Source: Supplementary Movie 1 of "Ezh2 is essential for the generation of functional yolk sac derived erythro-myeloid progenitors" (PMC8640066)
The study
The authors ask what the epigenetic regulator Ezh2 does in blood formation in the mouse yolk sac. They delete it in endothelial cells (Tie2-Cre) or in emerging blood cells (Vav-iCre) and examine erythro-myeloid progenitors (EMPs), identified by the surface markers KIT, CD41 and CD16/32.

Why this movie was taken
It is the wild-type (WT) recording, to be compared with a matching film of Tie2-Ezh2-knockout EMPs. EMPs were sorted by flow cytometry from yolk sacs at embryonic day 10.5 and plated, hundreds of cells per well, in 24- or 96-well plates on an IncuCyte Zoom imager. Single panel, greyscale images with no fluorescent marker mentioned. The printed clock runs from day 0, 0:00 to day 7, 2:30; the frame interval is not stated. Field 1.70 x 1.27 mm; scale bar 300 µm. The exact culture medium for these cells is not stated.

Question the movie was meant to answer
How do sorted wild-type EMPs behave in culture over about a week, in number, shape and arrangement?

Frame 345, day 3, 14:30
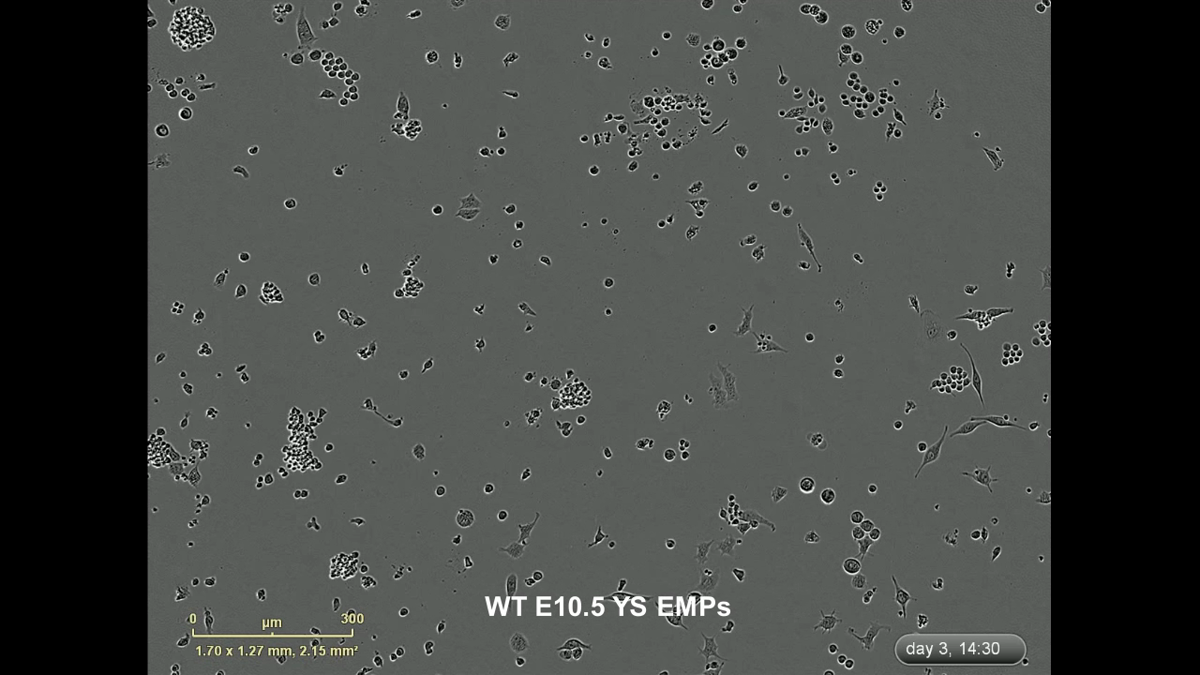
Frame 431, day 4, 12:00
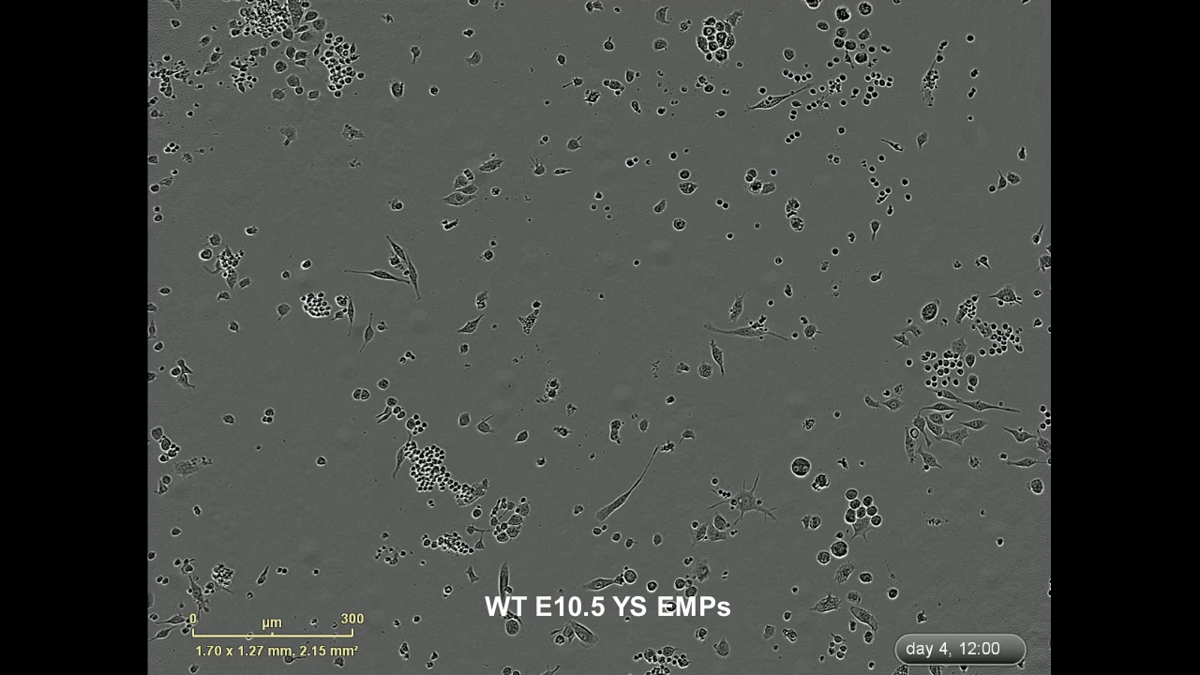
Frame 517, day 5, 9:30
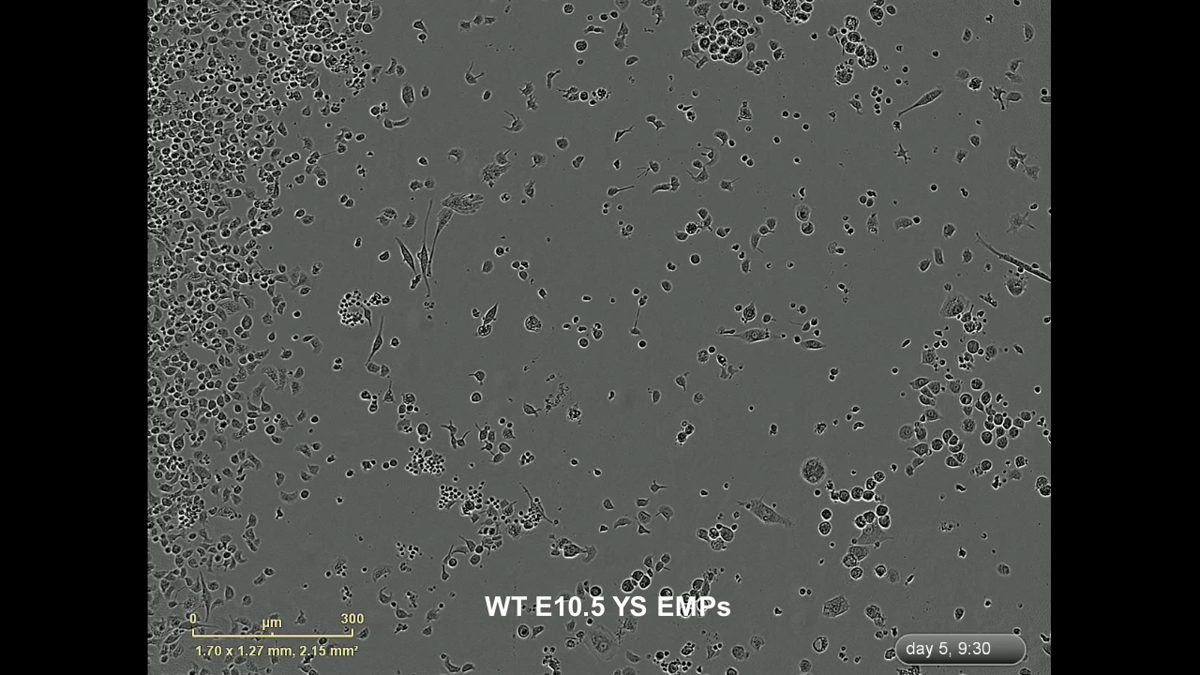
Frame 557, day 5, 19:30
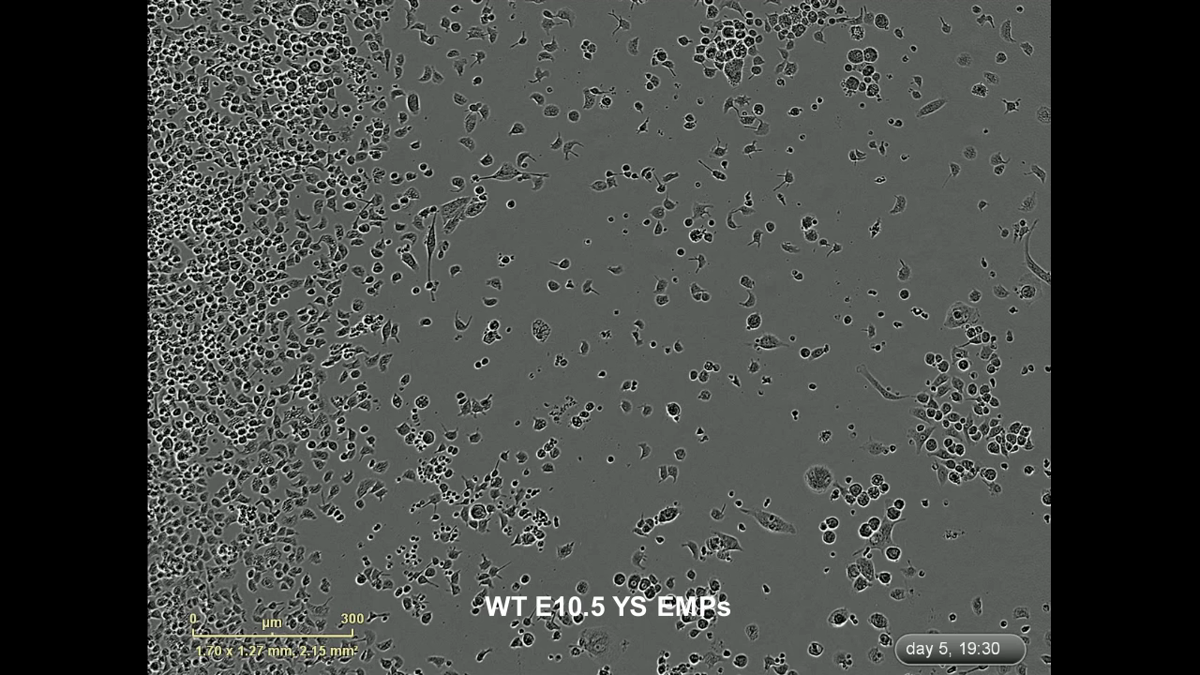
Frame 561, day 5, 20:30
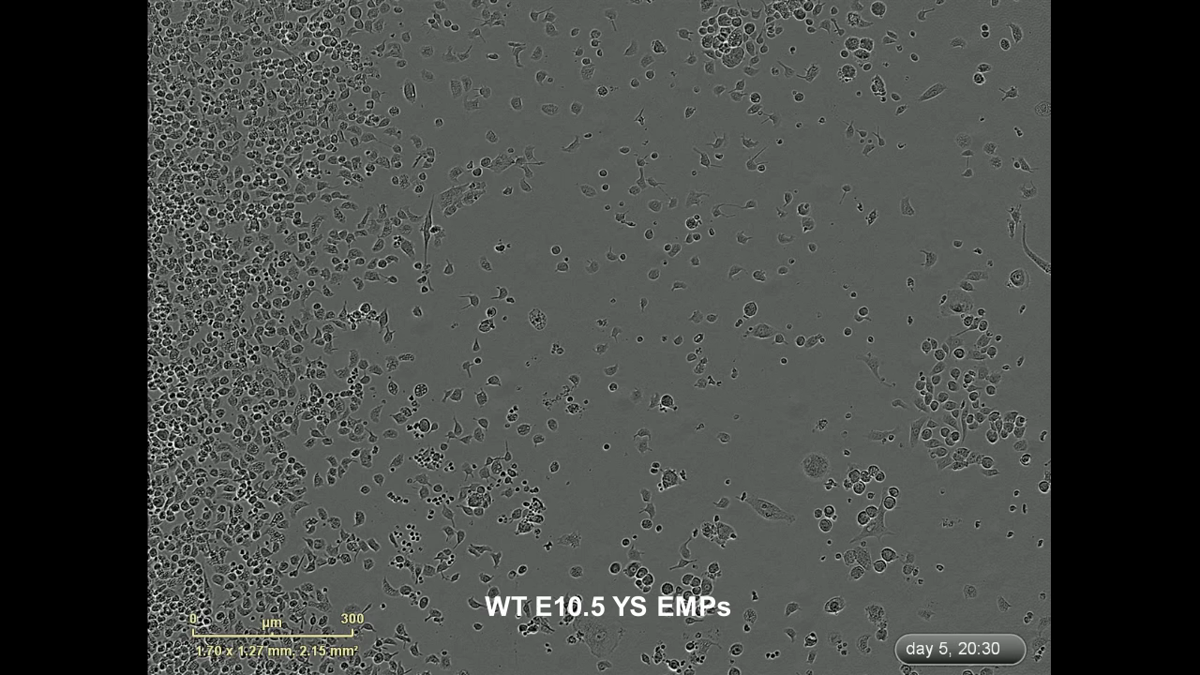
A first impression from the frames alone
A clump of small cells stops beside a large granular cell and later surrounds a large round cell at the same spot. Seen: a solitary large granular cell keeps nearly the same place from about day 2, 20:00 to day 4, 6:30, looking flatter and more spread from about day 4, 1:30. The drifting clump of small cells then stops and elongates there by about day 4, 11:30. Later views (frames 467-561) show a large round or vacuolated cell among the small cells at about the same place while they dwindle. Known: central macrophages bind erythroblasts in erythroblastic islands and clear expelled nuclei. Inference: a resident macrophage may capture, hold and later consume the clump, forming an island de novo from progenitors. The notes raised the island idea but not the earlier large cell at the stopping place. The clump hides that cell for some hours, so continuity is not proven.

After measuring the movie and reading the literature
Drifting blood-cell clump attaches to a waiting large cell
In one dish of mouse yolk-sac blood progenitors, one large grainy cell that had been in view for about 35 hours was touched by a drifting clump of small cells and was coated with some of them half an hour later; it resembles a known blood-forming 'island', but it was seen once, no cell was labelled, and other contacts did not last.

The decisive tests are missing: nothing in this film is labelled, no adhesion was blocked, and clump contacts across the whole field were not counted. What follows is one event in one movie.

A large granular cell, about 32 um across with its halo and growing to about 38 um, can be followed every 30 minutes from frame 273 to 413, some 35 hours. It alternates between spread and round states, so flattening on day 4 is not a special step. The drifting clump touches it at frame 415. Half an hour later small cells sit on it, and a chain of them then links it to the clump. Dark spots within 25 um rise from 2 at frame 409 to 13 at 417, dip to 6 at 425 and reach 21 at 465. The loaded cell stays visible to 457, which closes most of the gap the first reader worried about. A vacuolated cell ringed by small cells is seen to about 499. Outlines are unclear at 501-515, so the granular cell seen from 519 is probably, but not provably, the same one.

The proposed cause does less well. The clump had slowed to about 6 um/h before contact, was almost still after it, then moved again at 11-19 um/h; other clumps move at medians of 4.5-10.5 um/h. Of three contacts noticed between a clump and a large cell, only this one lasted. Another large cell stayed uncoated. A clump elsewhere moved only 23 um net in 22.5 hours with no giant cell in view, and rafts at the right edge dissolved among ordinary spread cells. Local counts of clustered small cells stay near 80-100 from 449 to 513, so consumption is not shown.

The best reading is that a macrophage-like cell bound probable erythroid cells brought by a raft, about even odds, with plain sticking after collision as the main rival. Both fates are expected, since wild-type EMPs give granulocyte/macrophage and erythroid colonies. The knockout film has no rafts and cannot serve as a control.

The paper uses the film only for growth and plots cell area. Islands in culture, including live imaging in progenitor cultures that make both partners, are known. Only the order, a ready-made raft meeting a cell already in place, might be new. Live F4/80 or CD169 with TER119, and a count of docking against chance contacts, would decide.

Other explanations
1. Passive collision and general stickiness, with no island function: about 0.3. For: clumps drift, slow and merge elsewhere; the top-centre clump moved only 23 um net over 22.5 h (frames 261-351) and dissolved with only ordinary spread cells visible. Against: dense, persistent coat on this one cell, with a connecting chain.
2. Clearance of dying cells as the main event: about 0.1. For: debris at dissolving clumps and a large vacuole from 455. Against: rosette cells keep crisp outlines to about 499 and local counts do not fall by 513.
3. Anything else, including a megakaryocyte as the large cell: about 0.1. Round phases fit; repeated spreading and the vacuole fit less well.
Separate question, identity over time: a different large cell after 501, about 0.2; during 415-457, under 0.1.
Artefact: docking is judged within single frames, so stage jitter cannot make it; jitter does weaken the speed values.

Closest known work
Nearest opened: PMC5279789 (passages). Human CD34+ cultures make both macrophages and erythroid cells that form islands; live imaging is described as showing a macrophage attracted to a dividing erythroblast. Same: both partners from progenitors in one culture, filmed. Differs: human cells with an Mpl growth switch in methylcellulose, identities supported by staining and flow cytometry; there the macrophage is attracted to the erythroblast, here a raft reaches a nearly stationary cell.
PMC5220011 (passages): review; islands reconstituted in vitro from macrophages and erythroblasts; alpha4 integrin-VCAM-1 binding; pyrenocyte engulfment; EMPs hold erythroid and macrophage potential.
Abstract openings only: PMC6382809, PMC7932694, PMC8721478.
Left as new: only the order of events in one film of mouse EMPs, a ready-made raft attaching to a cell already in place.

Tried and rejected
Template tracking lost the large cell (scores down to 0.13-0.4) and was replaced by registered tiles. Registration is imperfect (median support 0.53, slow sideways drift), so net movement and speeds are approximate. First blob counter missed obvious clumps; a second run returned nothing; the third finds clumps but splits or merges cells and counts texture. Rejected: that a giant cell is needed for clumps to vanish, since right-edge rafts broke up over 421-485 among ordinary spread cells. My first draft gave the top-centre clump 45 h at rest; the measured span is 22.5 h.

